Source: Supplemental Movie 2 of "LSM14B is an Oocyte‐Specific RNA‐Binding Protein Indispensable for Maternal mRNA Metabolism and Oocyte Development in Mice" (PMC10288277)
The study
The authors catalogue the RNA-binding proteins of mouse oocytes, then study one of them, LSM14B, using knockout mice (Lsm14b-KO). They ask what it does in oocyte development and in the handling of stored maternal mRNAs.

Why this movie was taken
To follow meiotic maturation live in an oocyte without LSM14B; a companion movie shows a wild-type oocyte. Fully-grown, germinal vesicle-stage oocytes were injected with mRNAs for the two markers, matured in culture and filmed on a spinning-disk confocal microscope. Green is β5-tubulin-EGFP (microtubules); red is H2B-mCherry (chromosomes); overlap looks yellow or orange. It is a single merged panel centred on one oocyte, with part of another green object at the top edge. The printed clock runs from 6 h to 25 h, presumably hours of in vitro maturation; the frame interval is not stated. Scale bar 10 µm as stated; the bar touches the left edge and may be cropped.

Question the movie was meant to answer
How do the microtubules and chromosomes of an Lsm14b-KO oocyte behave during maturation in culture, and when do any changes happen?

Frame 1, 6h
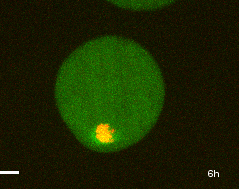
This is a fully grown mouse oocyte resuming meiosis, a phase in which transcription is largely silent and the cell relies on stored maternal mRNAs and their timed translation. In wild-type oocytes, CDK1-cyclin B breaks down the germinal vesicle and condenses the chromosomes. Many acentriolar microtubule-organizing centres then build a bipolar spindle, which is carried to the cortex so that anaphase I can shed a small polar body. The egg then keeps CDK1 activity high and arrests at metaphase II with a new spindle. This oocyte lacks LSM14B, so the movie tests which of these steps fail without a protein thought to help manage those mRNAs.

At 6 h the oocyte has already entered meiosis I: H2B marks a compact, lobed mass of condensed chromosomes, and no round, tubulin-poor nucleus remains. β5-tubulin is concentrated on and around this mass, above the soluble pool filling the cytoplasm, so microtubules are assembling there. The chromosomes form no clear plate and no two poles are resolved, which suggests prometaphase I, although a tilted spindle could look similar. They already lie close to the cortex, either through migration or because the nucleus was off-centre. No polar body is visible. So far, meiotic entry and microtubule assembly do not require LSM14B.

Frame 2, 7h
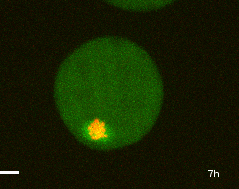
The oocyte is probably still in prometaphase I, building microtubules around its chromosomes. β5-tubulin now forms a clearer halo, strongest on two opposite flanks of the H2B mass. It had been weighted toward the cortical side at 6 h. Two-sided enrichment could be an early step toward bipolarity, as microtubule-organizing centres are sorted apart by kinesin-5 and other motors, but no focused poles or spindle outline are visible. The soluble tubulin looks slightly dimmer, which may reflect bleaching as much as assembly into polymer, because the neighbouring object dims too.

The chromosomes remain one rounded cluster, with individual lobes projecting from its edge, so they may still be pushed and pulled by unstable kinetochore attachments. A plate viewed face-on remains possible. The cluster has shifted sideways beneath the cortex without getting clearly closer to it, so this is not evidence of directed spindle migration. The wild-type companion oocyte already shows a bipolar spindle with a chromosome band at 6 and 7 h. This oocyte may therefore be an hour or more behind in spindle assembly, unless its spindle is simply seen end-on. Anaphase I usually comes hours later, so that step is not yet delayed.

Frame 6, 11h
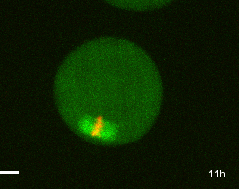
Between 7 and 11 h the oocyte builds a bipolar meiosis I spindle and gathers its chromosomes at the equator, so neither step strictly requires LSM14B. By 8 h, β5-tubulin already forms two masses flanking an elongated H2B band, supporting the earlier reading of the two-sided halo as emerging bipolarity. Part of this quick change is probably the spindle turning into side view, because the 8 h band is about as long as the rounded 7 h cluster was wide. Through 10 and 11 h the microtubule array brightens and lengthens slightly into a barrel with broad ends, as expected without centrioles. The band keeps its width until 10 h and is narrower at 11 h, as an uneven plate. Kinetochores are probably stabilizing attachments that pull homologous chromosomes toward opposite poles, with cohesin still holding each pair together.

This looks like late prometaphase or metaphase I, with no separation of chromosomes and no polar body. The spindle lies close to the cortex but roughly parallel to it. This is not clearly abnormal: the wild-type companion's spindle also lies along the cortex whenever it is seen side-on before anaphase. Anaphase is not clearly overdue.

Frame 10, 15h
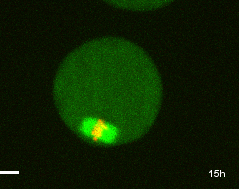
The oocyte is holding at metaphase I rather than entering anaphase. At every hourly time point the spindle stays bipolar with a single H2B band at its equator. Homologs never visibly part, and no polar body forms. The wild-type companion oocyte has separated its chromosomes and is extruding a polar body by 14 h, so anaphase now looks late in this oocyte, although one pair of cells cannot exclude normal variation.

The plate has not tightened further: from 12 h it is broader and more ragged than at 11 h. Chromosomes project from it into both half-spindles at 13 h, and an arm still reaches into one of them at 15 h, although slight spindle tilt could contribute. If some kinetochores are still poorly attached, the spindle checkpoint could be restraining APC/C, preserving securin and cyclin B and hence cohesin. Mistimed translation of cell-cycle regulators could also block APC/C; the markers cannot distinguish these.

β5-tubulin in the spindle is brightest at 15 h relative to the cytoplasm, suggesting denser microtubules, though focus may contribute. The spindle still lies roughly parallel to the cortex.

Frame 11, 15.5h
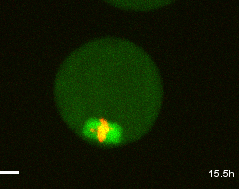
The oocyte remains in metaphase I, but its chromosomes are not all aligned. Most of the H2B still forms one plate that spans the spindle's width, while one small H2B body sits apart, within one half-spindle toward its pole. A smaller protrusion extends from the plate's other face. Nothing resembles two separating chromosome sets, so this is not anaphase.

The stray body is probably a chromosome whose kinetochores are attached to only one pole or have lost a stable attachment, either a whole bivalent or a homolog that separated early. It may also have been present earlier, outside the focal plane. A misaligned chromosome would fit continued checkpoint restraint of APC/C, although mouse oocytes can enter anaphase with a few unaligned chromosomes, so it may not by itself explain the delay.

β5-tubulin dims in the spindle, cytoplasm and neighbouring object alike, which points to imaging rather than spindle disassembly. The spindle keeps its length and its position along the cortex.

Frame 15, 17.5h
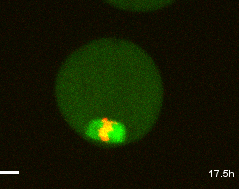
The oocyte is still held in metaphase I at 17.5 h, more than six hours after its chromosomes first gathered into a plate. At each half-hour the H2B remains one band across a bipolar spindle, with no separating sets and no polar body. This strengthens the case for a block or long delay before anaphase, since spindle assembly itself succeeded.

The plate is still being remodelled. The stray H2B body is gone from its half-spindle by 16 h and is not seen again, so that chromosome probably rejoined the plate, unless it left the focal plane. Chromatin on the plate's other face, which already projected at 15 and 15.5 h, draws in at 16 and 16.5 h. It then reaches out again into that half-spindle at 17 and 17.5 h, along its cytoplasmic side. Unstable or unequal kinetochore attachments could cause this back-and-forth and could keep the checkpoint active, but a failure to activate APC/C for other reasons would also leave chromosomes shifting on a persistent spindle.

β5-tubulin is now brighter in one half-spindle, perhaps because the spindle has tilted through the focal plane. The spindle neither elongates nor turns a pole clearly toward the cortex.

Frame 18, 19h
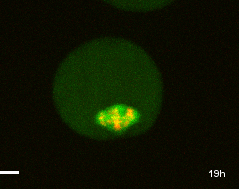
The oocyte's metaphase plate breaks up abruptly between 18.5 and 19 h, ending a hold of more than seven hours. The bipolar spindle still carries a single H2B band at 18.5 h. By 19 h, chromosome clumps spread along almost the whole spindle, some near each pole and many still around the middle. This could be anaphase I, with late APC/C activation releasing separase to cut arm cohesin, but segregating disorderly with lagging chromosomes. Gradual loss of cohesion or of kinetochore attachment could instead scatter chromosomes without APC/C. Spindle tilt alone is unlikely to explain clumps at both ends.

The spindle survives but remodels: its broad ends taper, it lengthens only slightly, and it shifts sideways and inward. The adjacent cortex flattens and the cell outline changes, perhaps because CDK1 is falling and cortical actomyosin is contracting. No polar body is visible. If this is anaphase, the earlier hold was a delay rather than a permanent block.

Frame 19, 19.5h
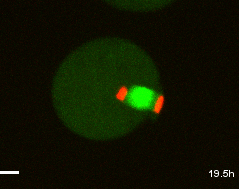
The oocyte has completed the poleward separation of anaphase I and is beginning to extrude a polar body. H2B now marks two compact, well-separated sets at opposite ends of the spindle, with no lagging chromatin visible between them. This supports reading the 19 h scatter as early, uneven anaphase, and makes a gradual loss of cohesion or attachment unlikely. The long metaphase I hold was therefore a delay, with anaphase about five hours later than in the wild-type companion oocyte: APC/C presumably activated late, freeing separase to cut arm cohesin.

β5-tubulin has left the poles and concentrates between the sets, as expected when antiparallel microtubules bundle into a central spindle that helps direct cytokinesis. The spindle also now points outward, with one set in a small cortical bulge, after lying parallel to the cortex through the hold. The wild-type companion makes a similar turn at anaphase, so this step appears intact without LSM14B. Cortical actomyosin probably helped rotate it, although whole-cell rolling could contribute to its new position. The bulge is not yet pinched off, and equal chromosome numbers cannot be judged.

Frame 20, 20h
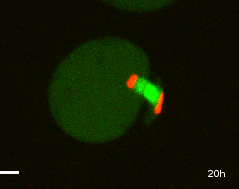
The oocyte is now carrying out the asymmetric cytokinesis of meiosis I, though the polar body is not yet cut off. The cortical bulge has become a thin, cap-shaped polar body holding the outer chromosome set, and the oocyte surface has drawn in on both sides of the spindle that joins them. An actomyosin ring, probably positioned by RhoA signalling from the central spindle, would produce this furrowing. The midzone narrows by roughly a third while the two H2B sets stay about as far apart, so the microtubule bundle is being squeezed rather than elongating.

β5-tubulin is brightest on the polar-body side, from about where the spindle leaves the oocyte, probably marking compacted antiparallel microtubules, though spindle tilt could contribute. The outer set is flattened against the far surface, perhaps pressed by the unseen zona pellucida. No chromatin lies in the cleavage plane. Once late anaphase began, the division machinery therefore worked without LSM14B.

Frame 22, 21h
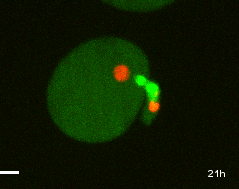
The oocyte is completing cytokinesis, while the chromosomes it kept are behaving as if leaving M phase. By 20.5 h the central spindle has a waist. By 21 h β5-tubulin forms two dense lobes joined by a thin neck at the cleavage plane, as expected when the contractile ring compacts antiparallel microtubules into a midbody. Final abscission cannot be judged.

The retained H2B set rounds up, then swells into a larger, dimmer, smooth-edged sphere. It moves inward, away from the midzone and cortex, with no microtubules concentrated around it. In wild-type oocytes, chromosomes stay condensed near the cortex while CDK1-cyclin B rises again and a meiosis II spindle assembles. Decondensation into a nucleus, perhaps because cyclin B is not resynthesized, would fit, but a transient telophase clump or face-on view remains possible.

The polar-body set stays compact; a small H2B spot beside its microtubules may be left from the tapering tail seen at 20.5 h. Cytoplasmic tubulin brightens in the neighbour too, suggesting an imaging change.

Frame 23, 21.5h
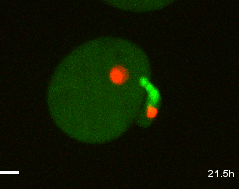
The oocyte is probably rebuilding an interphase-like nucleus around the chromosomes it kept, rather than entering meiosis II. The retained H2B body is about an eighth wider than at 21 h and stays round and smooth-edged. It now has a dense part on one side and a dimmer crescent facing the midzone. This would fit a nuclear envelope enclosing unevenly decondensing chromatin and imported free H2B, and it makes a face-on plate or brief telophase clump less likely. No envelope marker is present, so the envelope itself is inferred. Still no microtubules gather around this chromatin, as they should if CDK1-cyclin B were rising to build a second spindle. The wild-type companion has microtubules around its retained chromosomes within about an hour of its polar body forming.

The polar-body set remains compact, so the two sets are behaving differently despite their shared division. The β5-tubulin lobes now form one thinner, bent band still running between oocyte and polar body. The midbody bridge therefore persists, with no visible abscission; the fainter waist may reflect bundle remodelling or a focal shift.

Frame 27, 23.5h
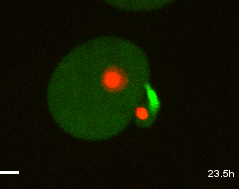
The oocyte is enlarging an interphase-like nucleus instead of building a meiosis II spindle. The retained H2B body stays round and widens at each half-hour, by roughly 30% over two hours. Most of the growth is in a dim zone that now surrounds a dense core. The zone probably contains nucleoplasm with imported free H2B, and the core incompletely decondensed chromatin, although a sphere's thicker centre could exaggerate the contrast. Total H2B signal in the body rises as it grows, which fits import better than mere swelling. Such sustained growth makes a transient telophase clump very unlikely.

Four hours after anaphase, no microtubules gather around this body, suggesting that CDK1 activity remains low. In other work, oocytes lacking cyclin B1 enter an interphase-like state after the first polar body, whereas those lacking cyclin B2 can reach metaphase II (PMC7993350). An independent Lsm14b knockout also forms nuclei at this point, with less cyclin B1 and more inhibitory CDK1 phosphorylation (PMC10425512), so weak CDK1 activation is a plausible cause here.

The polar-body chromatin stays compact and separates from the β5-tubulin bundle, most clearly at 23 h. From 23 h the bundle tapers at its oocyte end and lies mostly in the polar body. Its microtubules are probably being dismantled there as the bridge matures, but abscission cannot be confirmed.

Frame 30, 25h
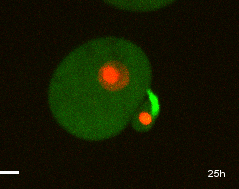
The oocyte remains in its interphase-like state to the end of the movie, five and a half hours after anaphase, with no meiosis II spindle around its chromosomes. The wild-type companion, by contrast, holds a bipolar second spindle with a chromosome plate to 25 h. The nucleus widens by about another 15%, but slows over the last half hour, perhaps as import of nuclear proteins approaches balance. The dense H2B core ends about the same size as at 23.5 h and sits off-centre within a round, sharply bounded dim zone. A sphere's greater central thickness cannot explain that offset, so the core is probably chromatin that remains condensed, surrounded by nucleoplasm containing free H2B.

The polar-body chromatin stays compact and now lies beside the β5-tubulin bundle, so their earlier separation was not lasting. The bundle shrinks somewhat but persists with its narrow tip at the cleft, leaving abscission unresolved. In other work, inhibiting CDK1 in late meiosis I likewise gives a nucleus and a persistent central spindle leading to the polar body (PMC4418673).

In this oocyte, losing LSM14B thus leaves spindle assembly possible, accompanies late anaphase I, and ends in nuclear formation instead of metaphase II arrest. In another Lsm14b knockout, a WEE1/2 inhibitor that lowers inhibitory CDK1 phosphorylation prevented the nucleus (PMC10425512), which supports weak CDK1 activity as the cause, but this movie does not test it.

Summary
A maturing oocyte relies on stored mRNAs and timed CDK1 activity: high to build the meiosis I spindle, lower at anaphase, then high again to hold metaphase II. This Lsm14b-KO oocyte had condensed chromosomes by 6 h, showed a two-sided spindle by 8 h and gathered its chromosomes into an uneven plate by 11 h. It then held a bipolar spindle, lying along the cortex, until 18.5 h, with chromosomes still shifting and one body away from the plate at 15.5 h. At 19 h the chromosomes scattered along the spindle. By 19.5 h they formed two sets with β5-tubulin between them, and a polar body bulged out and narrowed at its base by 20–21 h. APC/C and separase presumably drove this separation. From 21 h the retained chromatin rounded and swelled into what is probably a nucleus, which kept enlarging to 25 h. No meiosis II spindle formed, suggesting that CDK1 stayed low.

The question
The movie answers the descriptive question clearly for this one oocyte. Microtubules build a bipolar meiosis I spindle (8–11 h), which persists to 18.5 h, becomes a central spindle at 19.5 h and is compacted into a bundle still present at 25 h. Chromosomes align imperfectly, separate at 19–19.5 h and then split in fate: the oocyte's set swells into a nucleus-like body (21–25 h), while the polar body's set stays compact. The wild-type companion has a bipolar spindle at 6 h, divides by 14 h, gathers microtubules around its chromosomes again by 16 h and holds a second spindle to 25 h. Against it, anaphase is about five hours late here and metaphase II is missing. An independent knockout supports the second difference: nuclei form after the first polar body, with less cyclin B1 and more inhibitory CDK1 phosphorylation, and a WEE1/2 inhibitor prevents them (PMC10425512). That study already saw nuclei after 16 h of culture, so the long anaphase delay may be particular to this oocyte or these conditions. More oocytes and rescue are needed. The molecular cause is not shown.

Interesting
1. The retained chromatin forms a dense, off-centre core in a dim nucleus, while the polar-body set stays one compact ball. The core could be condensed chromatin, perhaps clustered around a nucleolus precursor, and the polar body may lack enough nuclear-assembly factors. The ball is also unlike the wild-type companion, whose polar-body chromosomes spread into separate clumps among microtubules, so the polar body may have left M phase too. The difference is clear; its cause is a guess. Lamin, an NLS reporter and DNA dye would test it.

2. The spindle lies along the cortex throughout the hold, then points outward by 19.5 h. The wild-type companion does much the same between 13 and 15 h, so this is probably ordinary behaviour in these cultures, not a knockout defect. Anaphase may trigger actomyosin-driven rotation, as in meiosis II. Confidence is moderate, because the whole cell may have rolled. Cortical landmarks, 3D imaging and myosin inhibition would distinguish these.

3. Chromosomes leave the plate during the hold (13–15.5, 17–17.5 h) and scatter at 19 h before separating. Unstable attachments could delay anaphase and cause aneuploidy, but the wild-type companion also has a ragged plate at 9 h and divides on time. Confidence is moderate for misalignment and low for the consequences. MAD2 imaging, MPS1 inhibition, securin or cyclin B reporters and chromosome counts would test this.

